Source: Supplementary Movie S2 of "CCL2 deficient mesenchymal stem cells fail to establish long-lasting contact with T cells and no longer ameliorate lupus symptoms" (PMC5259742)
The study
The authors give MSCs to lupus-prone MRL.Fas lpr mice and use time-lapse imaging in culture to examine how MSCs and T cells from these mice interact, testing chemokines made by the MSCs.

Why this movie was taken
It belongs to a set in which single chemokines are knocked down in MSCs by siRNA. Balb/c mouse bone marrow MSCs were seeded in the left chamber of a culture-insert dish and MRL.Fas lpr spleen T cells in the right chamber; after 3 h of preincubation the insert was removed, leaving a gap. From the order in the text, the MSCs here are most likely CCL2 knockdown, with Movie S1 the control-siRNA partner; the file has no descriptive caption, so this is not certain. Single panel, unstained cells, 10x objective, transmitted light with no fluorescent marker. One image every 2 min for 6 h. The yellow scale bar has no stated length.

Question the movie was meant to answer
How do the T cells move relative to the MSCs over 6 h when the MSCs have reduced CCL2?

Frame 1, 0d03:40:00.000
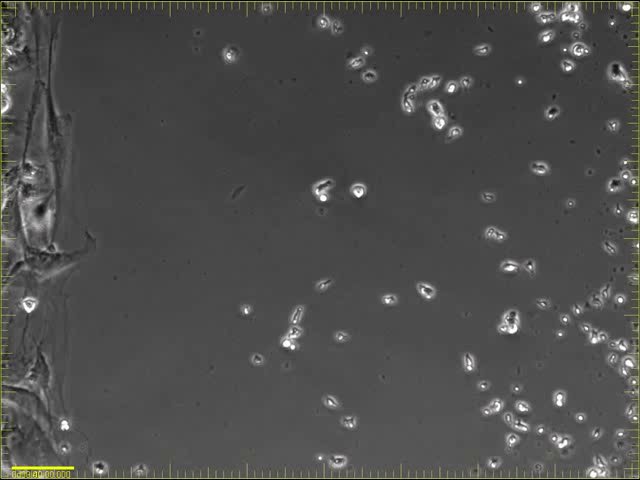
Two cell populations face each other across open substrate. The Balb/c MSCs are adherent stromal cells that crawl slowly by extending lamellae, and they also secrete chemokines. CCL2 from MSCs would normally spread into the gap and could guide T cells carrying its receptor, CCR2; bound receptor biases actin assembly toward the source, so a crawling lymphocyte polarises and turns up the gradient. Here CCL2 is probably knocked down, so the test is whether MRL.Fas lpr T cells still advance toward the MSCs or only wander. Nothing in the image reports CCL2, and other MSC chemokines may remain.

At this point the MSCs form a spread, elongated border, and one pushes a thin, pointed protrusion into the gap. The much smaller, refractile cells, presumably mostly T cells, are densest on their seeded side and thin out toward the MSCs. Many are elongated or irregular rather than round, which suggests motile polarity, but their long axes point in various directions. Some sit in pairs and small clusters. A few small bright cells already lie beside the MSC edge, but one frame cannot say whether they crawled, drifted when the insert was lifted, or are MSC-side debris. The clock reads 3 h 40 min, so this is a mid-assay scene and not the starting layout.

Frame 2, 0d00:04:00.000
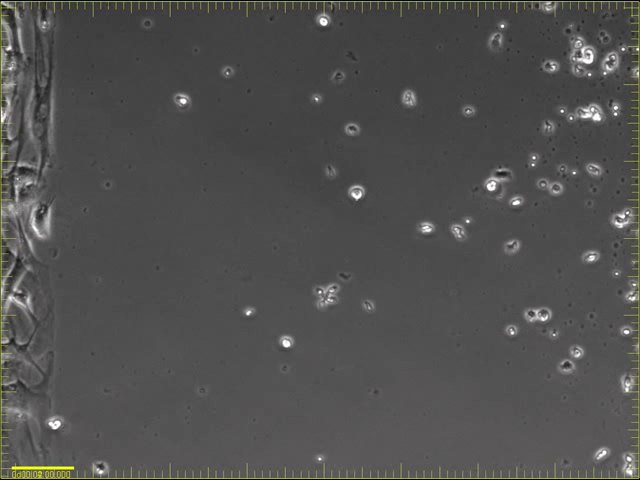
This is the start of the assay: the clock shows the first few minutes, so the 3 h 40 min scene belongs later, and this frame is the baseline for it. The MSCs end in a nearly straight margin, with several spindle-shaped cells lying along it, as expected where the insert wall held them. By 3 h 40 min one has pushed a protrusion past that line, probably by actin-driven lamella extension onto free substrate.

T cells are already scattered in the gap, many elongated, so presence there does not by itself show migration. Later the T-cell half of the gap holds more cells in new arrangements, suggesting active crawling, but the zone nearest the MSCs gains almost none. That fits wandering better than strong attraction, though two time points cannot give tracks. A few bright cells in the gap stay put and are probably stuck or dying. Bright cells already sit beside the MSC margin at this baseline, so they need not have crawled there.

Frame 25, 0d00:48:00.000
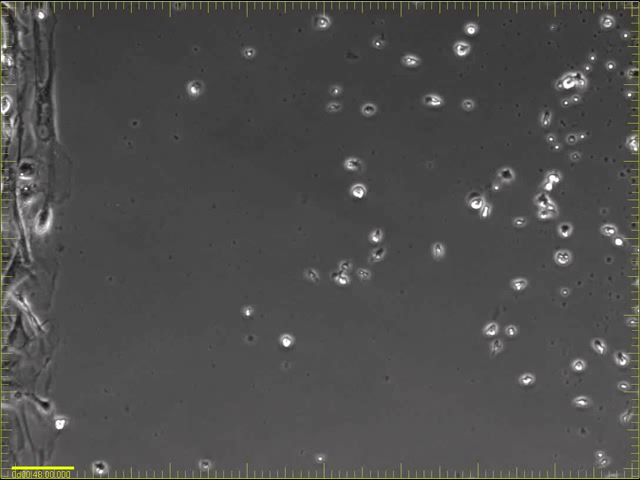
The T cells are crawling actively but show no collective advance toward the MSCs. Elongated cells on the T-cell side change heading and meet or leave neighbours within minutes, as expected when actin-driven fronts form and re-form without a dominant external cue. One cell, if its identity holds between frames, passes a stationary bright cell in mid-gap toward the MSCs, then turns back. The mid-gap cluster persists for about 40 min before loosening, so its contacts are probably adhesive but reversible.

Several rounder cells nearer the MSCs instead creep slowly and smoothly away from them in a similar direction, probably carried by medium flow. This qualifies my earlier reading: new positions alone do not prove crawling. The single round newcomer near the MSC side enters from outside the field's lower edge rather than crossing the gap.

Meanwhile, an MSC spreads a thin lamella past the margin, so the stromal cells remain motile. Weak guidance fits CCL2 loss, but without the control the cause stays open.

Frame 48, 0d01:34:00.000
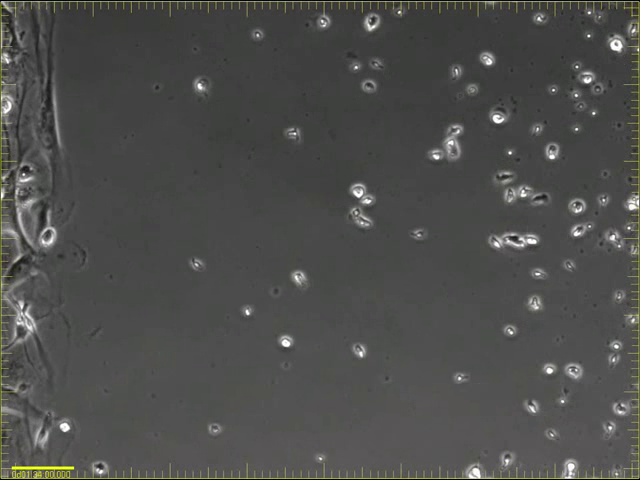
A few T cells now explore the MSC side of the gap by active crawling, while most stay on their seeded side. One elongated T cell, tracked across roughly the second half of the interval, advances toward the MSCs and then curves largely parallel to their margin without touching it. It travels against the slow drift of rounder cells and specks away from the MSCs, so flow cannot explain its path. Two other T cells in the gap head in opposite directions along it, which looks more like persistent wandering than turning up a shared gradient.

Contacts remain short-lived: the mid-gap cluster has dispersed, while T cells repeatedly gather beside a stationary bright cell and probably exchange places. This weakens any case for a stable cluster.

An MSC extends a curved lamella past the margin while a neighbouring cell body rounds up, perhaps by losing adhesion. Reduced CCL2 could explain weak guidance, but a few excursions cannot separate residual attraction from random motility.

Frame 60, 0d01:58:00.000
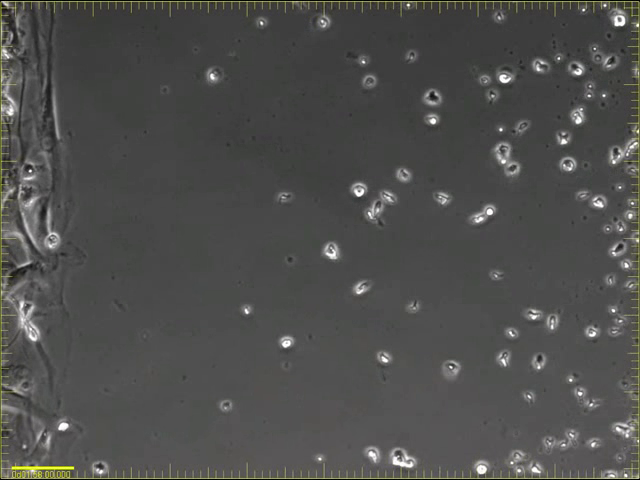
The T cells that had ventured furthest toward the MSCs turn back, so the exploration seen earlier does not become recruitment. The elongated T cell that had curved along the MSC margin reverses, crawls past a stationary bright cell and returns to mid-gap. A second T cell also moves away from the MSCs, and a third runs along the gap to the edge of the field. The two retreating cells cover several times the distance of the drifting round cells, so they are crawling actively. This favours persistent random motility, with new actin-driven fronts resetting direction, over sustained gradient sensing.

T cells from the seeded side still enter mid-gap, and one leaves the cluster there toward the MSCs. Another appears to tow a small round body, probably stuck to its surface.

The rounded MSC-margin cell becomes more compact. Detachment, mitotic rounding or an overlying leukocyte could explain it. Weak attraction fits CCL2 loss, but needs the control.

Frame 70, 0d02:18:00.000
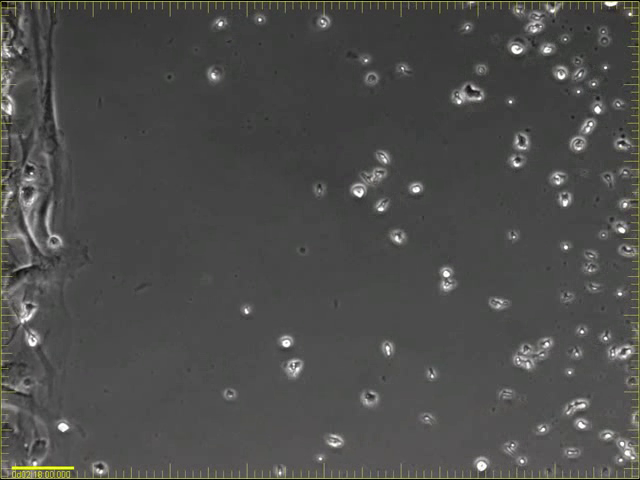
The T cells mount a new round of forward crawling, but their headings are still mixed. One enters along the upper edge of the field and heads toward the MSCs, and two others in the lower gap also gain ground that way. They travel against the slow drift of specks away from the MSCs, so they are crawling actively. This tempers my last note: the retreat was not a lasting trend. Over the same 20 min, a mid-gap T cell moves away from the MSCs, and another runs mostly along the gap to stop beside a stationary bright cell. Neighbours choosing such different paths still fit persistent random motility better than a strong shared gradient, though weak residual attraction remains possible.

The T cell towing a round body keeps it behind as it turns, which suggests attachment at the uropod, its adhesive rear.

No crawling T cell reaches the MSC border, which barely advances. The compact margin cell has not divided, but that does not settle its identity.

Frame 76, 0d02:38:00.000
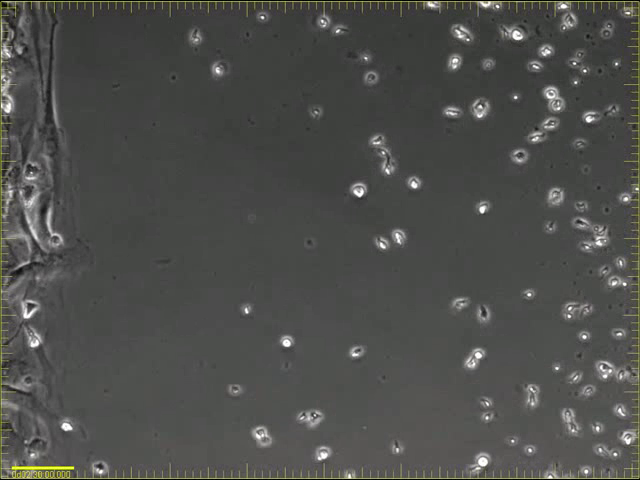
Several T cells in the gap crawl toward the MSCs at once, but they take separate routes. One crawls past a small stationary cell in the upper gap, two in the lower gap make clear inward progress, and another travels mainly along the gap with a smaller inward component. They move against the slow drift of rounder cells, so they are actively crawling. The leading upper T cell advances, then turns partly back.

Meanwhile, the T cell towing a round body runs along the gap and away from the MSCs, and a mid-gap T cell travels almost parallel to the margin. A smaller cell moving away from the MSCs meets an inward-crawling T cell, and the two end in contact.

This leaves room for residual attraction, perhaps through other chemokines, but only about 12 min have passed and tracked inward and outward moves are nearly balanced, so these few cells could share a direction by chance. Outward spreading from the crowded side would also fill the gap. No tracked T cell reaches the MSC border, which hardly moves.

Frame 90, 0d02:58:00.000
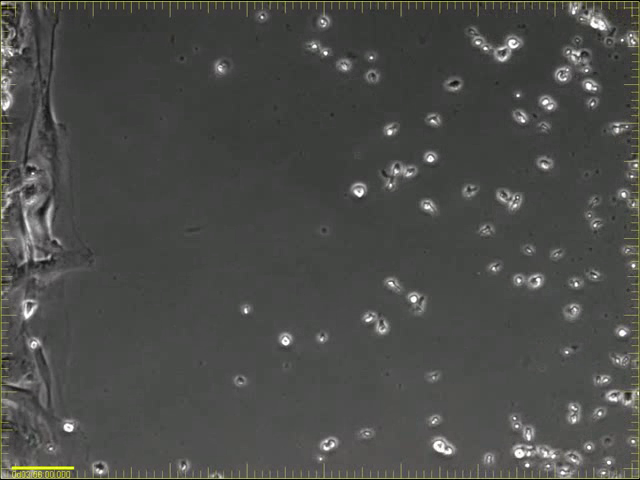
The T cells keep replacing one another at the front of the gap, so the inward movement seen earlier does not become steady recruitment. The leading upper T cell turns back, crawls past the stationary cell beside it and speeds up toward mid-gap. Lower down, a T-cell pair splits: one member heads obliquely toward the MSCs but runs down to the lower edge of the field and is leaving it by the end, while the other turns along the gap. A different, smaller T cell enters across that edge nearer the MSCs and becomes the closest crawling cell. Such different choices by neighbours fit persistent random motility better than a strong shared cue.

Behind them, several T cells, one carrying a bright round body, move inward from the seeded side and gather around a T cell that has nearly stopped. Because slow drift away from the MSCs continues, this is active crawling, but outward spreading from the crowded side or weak residual attraction could produce it.

The MSC lamella now ends in a sharper point, and the compact margin cell is no longer distinct. It may have respread or moved over the MSCs; no division is visible.

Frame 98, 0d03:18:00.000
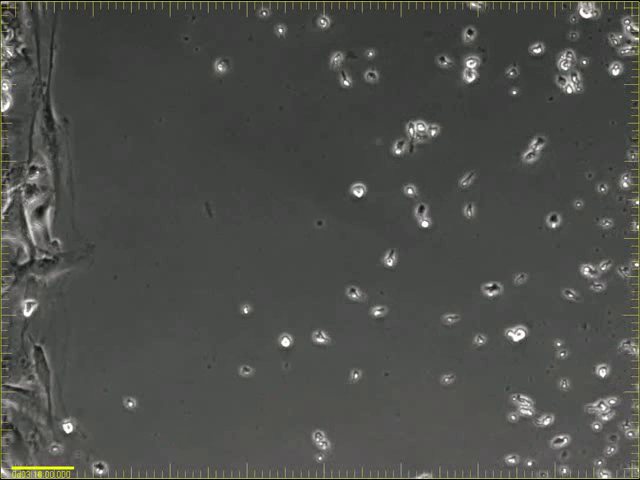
One small cell near the MSC side now makes the closest approach to the MSCs of any cell tracked so far. Having just entered from the lower edge, it moves inward, runs along the gap, then turns inward again. Its path opposes the earlier drift, so it is probably a crawling T cell, but it stops short of the border and is not evidence of recruitment by itself. In mid-gap another T cell gains ground toward the MSCs and ends beside a stationary bright cell, while an upper T cell leaves its group inward and then turns along the gap.

The T cell carrying a bright body makes a loop, first away from the MSCs and then back. The body trails through each turn, which strengthens the case for uropod attachment. Several T cells gather around a previously near-stationary bright cell, which shifts slightly with them, suggesting adhesive contact and pulling.

Mixed headings still favour persistent random motility, with weak attraction possible. The MSC protrusion narrows without net advance.

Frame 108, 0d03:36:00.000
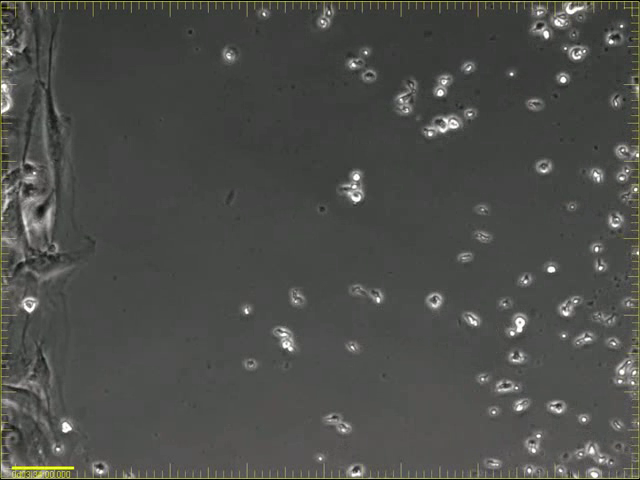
The T cells again fail to turn close approach into recruitment. The small cell nearest the MSCs crawls inward until it is close to a bright cell at the margin, slows, then swings away and reaches the lower edge of the field without visible contact with the border. This reversal near the presumed chemokine source argues against strong local attraction. Elsewhere headings still differ: one lower T cell gains steady ground inward and another runs inward to a stationary bright cell and stays against it, while an upper T cell turns back toward the crowded side and joins others.

Contacts now seem to shape movement more than a shared gradient does. The T cell carrying a bright body meets neighbours, and the group shifts inward onto the stationary mid-gap cell. The upper cluster strings out and exchanges partners, and its bright cell is displaced along with T cells, which strengthens the case for adhesive pulling.

The MSC protrusion holds its reach while a lower MSC changes shape. Residual attraction remains possible without the control.

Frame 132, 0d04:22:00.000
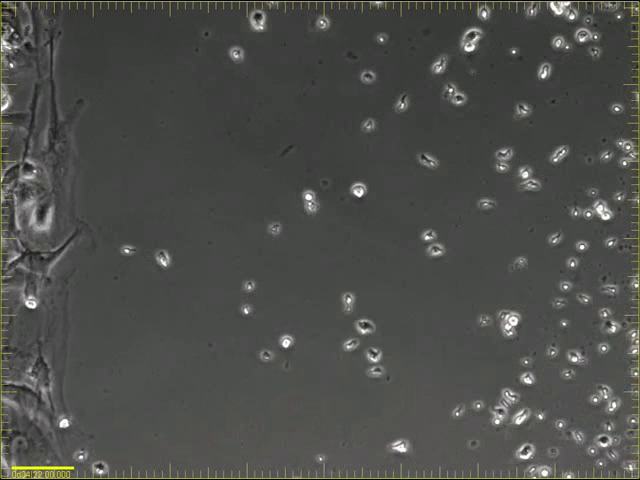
Two T cells now cross the open MSC side of the gap, the deepest paired advance so far. The leader crawls almost straight from mid-gap toward an MSC protrusion and stops short of its tip. The second leaves the cells around a stationary bright cell, heads inward and then turns along the gap, ending just behind. A drifting speck moves away from the MSCs throughout, so active crawling carries both. The leader's persistence modestly strengthens the case for residual attraction, perhaps through chemokines other than CCL2. Persistent random motility or following a neighbour could also explain it.

Other T cells keep their own headings: one moves inward before turning along the gap, and a small cell, probably the one that had reversed near the margin, reappears at the lower edge, moves further from the MSCs and leaves the field. Contacts still break and re-form: the upper cluster tightens and then scatters, and the T cell carrying a bright body separates from the stationary mid-gap cell and moves inward before slowing.

An upper MSC extends a slim protrusion into the gap, while the protrusion facing the leading T cells spreads a thin, fan-shaped lamella around its tip. Neither leading T cell visibly touches an MSC.

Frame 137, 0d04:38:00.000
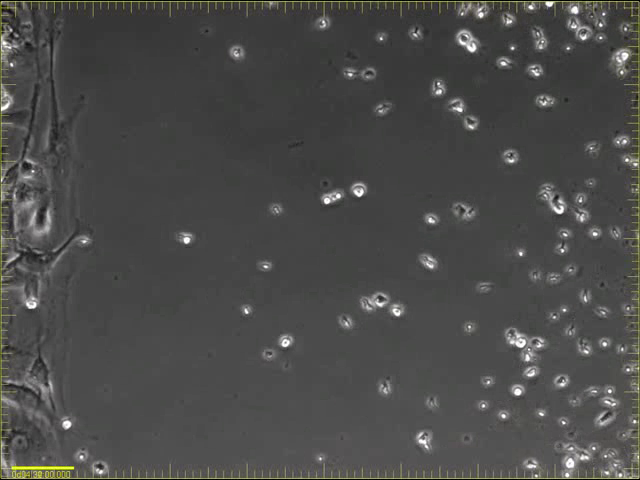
One T cell now reaches an MSC, the first apparent T cell-MSC contact by a tracked cell in this movie. The leader completes its inward run, slows sharply and ends against the thin fan lamella at the tip of the MSC protrusion, where it elongates and becomes less refractile. It has been there for only a few minutes and still shifts slightly, so this shows touch rather than arrest. Weak adhesion could slow it, perhaps through integrin binding to MSC adhesion molecules, although simple overlap cannot be excluded. Its directness strengthens the case for residual attraction, but one arrival could still come from persistent random motility.

Its companion had the same opportunity yet turned back and moved slightly away, which argues against a strong shared cue even close to the MSCs. In mid-gap, the T cell carrying a bright body retreats to the stationary bright cell with the body trailing again, and a second T cell retreats more slowly. Lower T cells regroup into a small cluster, while on the seeded side a bright cell shifts along with its partners, consistent with adhesive pulling. The MSC protrusion holds its reach, so the T cell did the travelling.

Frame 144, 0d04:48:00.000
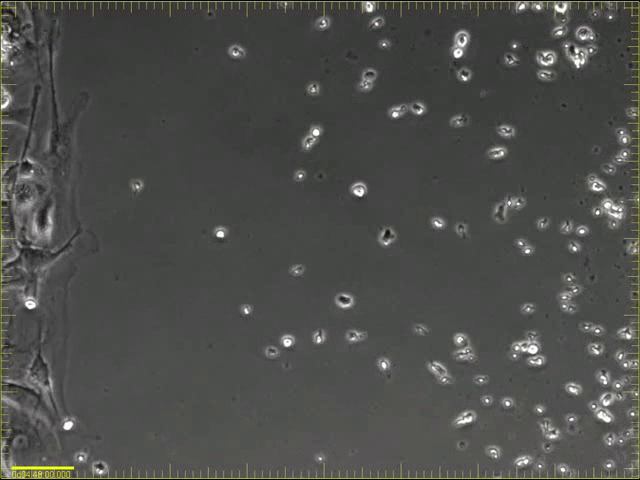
The first T cell to reach an MSC does not stay. It lies against the fan lamella at the protrusion tip for roughly 10 min at most, then slips off along the margin, becomes refractile again and crawls obliquely back into the gap. The T cell probably formed only weak adhesions, then repolarised with a new actin-driven front. Leaving so close to the presumed chemokine source weakens the case for strong residual attraction, although a single chemokine-exposed cell could also desensitise its receptors. The companion keeps retreating, and two T cells behind them also move away from the MSCs.

Elsewhere headings stay mixed. The T cell carrying a bright body leaves the stationary mid-gap cell and crawls mainly along the gap. The lower cluster scatters, with some members moving inward. On the seeded side, partners keep exchanging around a bright cell.

At the contact site, the MSC still shows the thin, fan-shaped lamella around its protrusion tip. That fan was already spread before the T cell arrived, so it is ordinary exploratory spreading rather than a response to the T cell.

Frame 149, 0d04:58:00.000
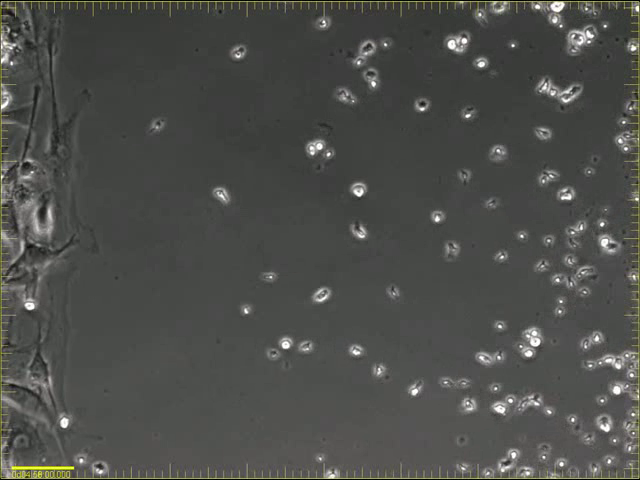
The T cells closest to the MSCs turn sideways, while several behind them advance. After a brief inward step, the T cell that had touched the protrusion runs along the gap and angles away from the border. Its companion stops retreating, elongates and travels the same way. Neither returns to the MSCs, so proximity still does not hold them, though their similar headings could reflect a local cue or chance.

In mid-gap, at least four T cells gain ground inward by active crawling against the drift. In the upper gap, one member of a T-cell pair runs far inward while the other barely moves. That inward shift keeps residual attraction possible, but the split favours cell-by-cell decisions, and outward spreading from the crowded side remains an alternative.

The T cell carrying a bright body has nearly stalled, and a small neighbour joins it. Lower clusters string out, while the group around a seeded-side bright cell persists as partners leave. The MSC protrusion pulls back slightly, with only a thin lamellar edge beyond it and no new T-cell contact.

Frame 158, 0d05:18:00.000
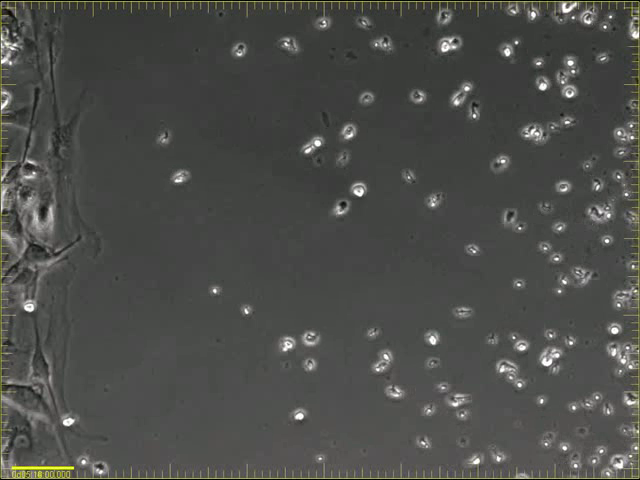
The T cells push several more explorers toward the MSCs, but proximity again fails to become recruitment. The T cell nearest the border first crawls inward, then swings away and along the gap. Meanwhile its neighbour moves steadily toward the MSCs, leaving the two close together without visible contact. A smaller T cell lower in the gap also keeps an inward course throughout. These persistent runs leave room for residual attraction, but the nearest cell's reversal again argues against a strong, shared cue.

Farther back, one T cell leaves the upper group and moves inward, while another enters from the lower edge, advances and slows. A mid-gap T cell runs mostly along the gap to the cells around a stationary bright cell, and another advances before curling back. This mixture still suits persistent random motility with outward spreading from the crowded side.

A lower MSC now extends a thin protrusion past the margin, and the fan-like lamella above it persists, so the MSCs explore without advancing as a sheet.

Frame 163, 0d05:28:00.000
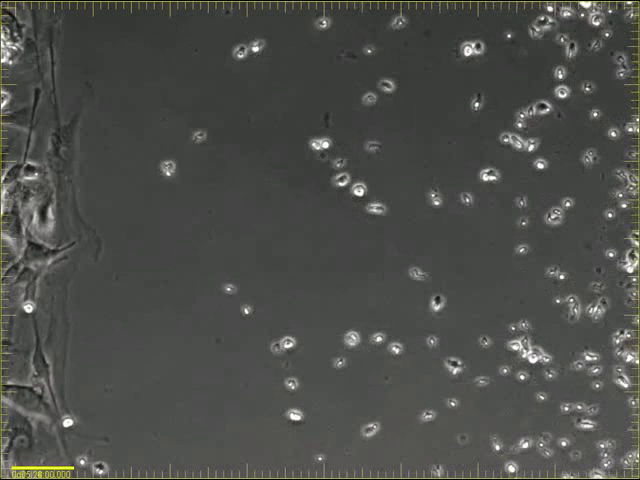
The two T cells nearest the MSCs part after a close pass, and again neither is recruited. The smaller one turns toward its neighbour, passes close to it, then crawls steadily back into the gap. The larger one gains some inward ground before partly reversing. The smaller T cell lower in the gap, which had kept an inward course, now stalls and edges back, so the persistence I noted there was temporary.

Farther out, an upper T cell crawls inward until it meets a stationary cell, while one from the lower gap retreats a long way. Another slides past the stationary mid-gap cell and away from the MSCs, as a neighbour runs along the gap to the same spot, leaving a short chain. Such local contacts, rather than a shared gradient, probably shape these stops and turns. A seeded-side bright cell shifts inward with its clustered partners, again suggesting adhesive pulling.

The MSC protrusion shortens slightly while its fan-like lamella persists. Weak attraction fits CCL2 loss but still needs the control.

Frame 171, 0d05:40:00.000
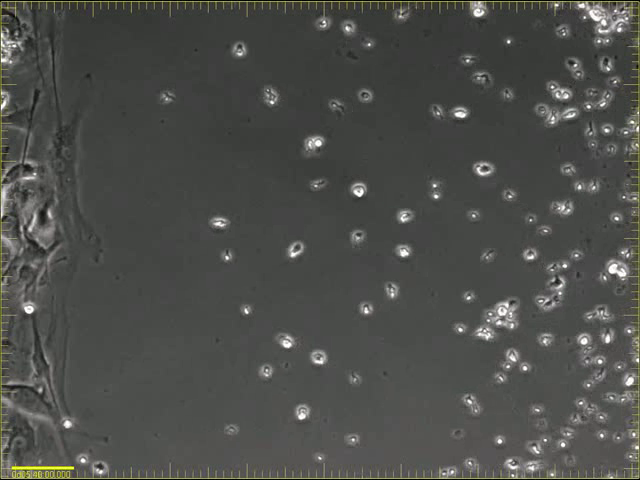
The two T cells nearest the MSCs swap directions. The larger one stops holding its ground and crawls along the gap, then away from the border. The smaller one, retreating when last described, arcs round within minutes and runs steadily inward, becoming the closest. Such reversals at similar range suggest each cell resets its own actin-driven front, which fits persistent random motility better than a strong gradient both can read.

The short mid-gap chain also breaks up: one T cell heads inward while another moves away, leaving the stationary bright cell behind. Two T cells lower in the gap gain ground inward, and one from below enters, approaches, then turns back. Inward gains therefore remain compatible with weak attraction or outward spreading from the crowded side.

On the seeded side, a cluster travels inward and along the gap with its bright cell, again suggesting adhesive pulling. The MSC protrusion retracts further while its neighbouring lamella persists, and no tracked T cell touches the border.

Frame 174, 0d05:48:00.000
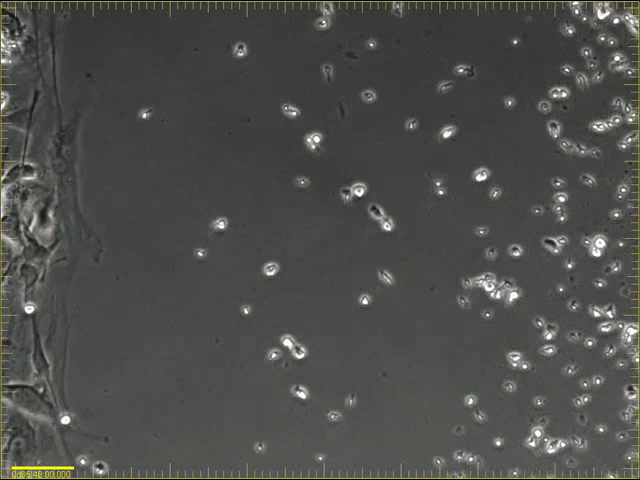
The T cells again pair inward crawling with retreat by cells at similar range, so no shared direction emerges. The T cell nearest the MSCs keeps its inward run, and two others in the lower half of the gap also gain ground. Yet one T cell behind the leader turns back, and another low in the gap retreats steadily. The larger cell at the front hardly moves. The persistent inward runs leave weak residual attraction possible.

Contacts form throughout mid-gap. One T cell crawls along the gap and stops against the stationary bright cell, two neighbours move inward and join end to end, and another closes on a bright cell lower down. These are probably brief adhesive encounters, like the earlier ones.

On the seeded side, a compact cluster strings out while its bright cell shifts inward and along the gap. A second bright pair shifts the same way, extending the evidence for adhesive pulling, though the cells may also be crawling themselves.

The MSC border hardly changes, and no tracked T cell reaches it.

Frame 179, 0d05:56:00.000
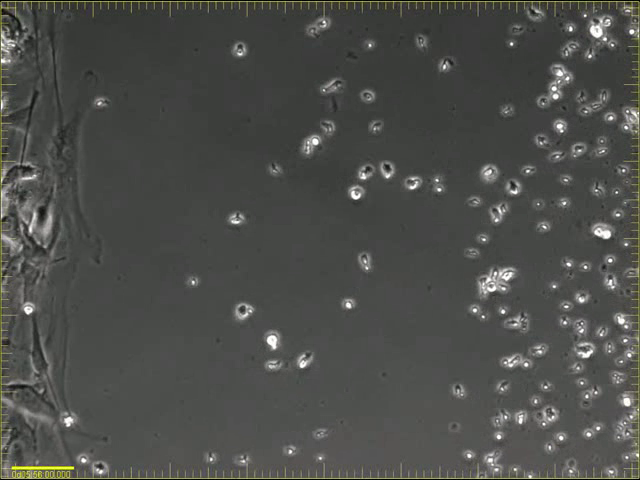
One small T cell sustains its inward run and nears the MSCs, but the cells behind it still do not share its heading. Already leading when last described, it crawls almost straight across the open gap and ends about a cell length from an upper MSC's lamella, with no visible contact. Its persistence again leaves residual attraction possible, through leftover CCL2 or another chemokine. However, the larger T cell near the front edges back, and the smaller one beside it runs mainly along the gap. In the upper gap one T cell moves away from the MSCs while two others gain ground inward.

Contacts keep interrupting runs: a T cell crawls obliquely inward until it meets a small bright cell and stays against it, and the lower chain separates. On the seeded side, elongated T cells gather around a bright cell like a rosette, consistent with adhesion to it.

At the lower MSC margin, a smooth round cell becomes lobed, perhaps blebbing as it dies or regaining motility. With the 6 h assay almost over, no mass recruitment has occurred.

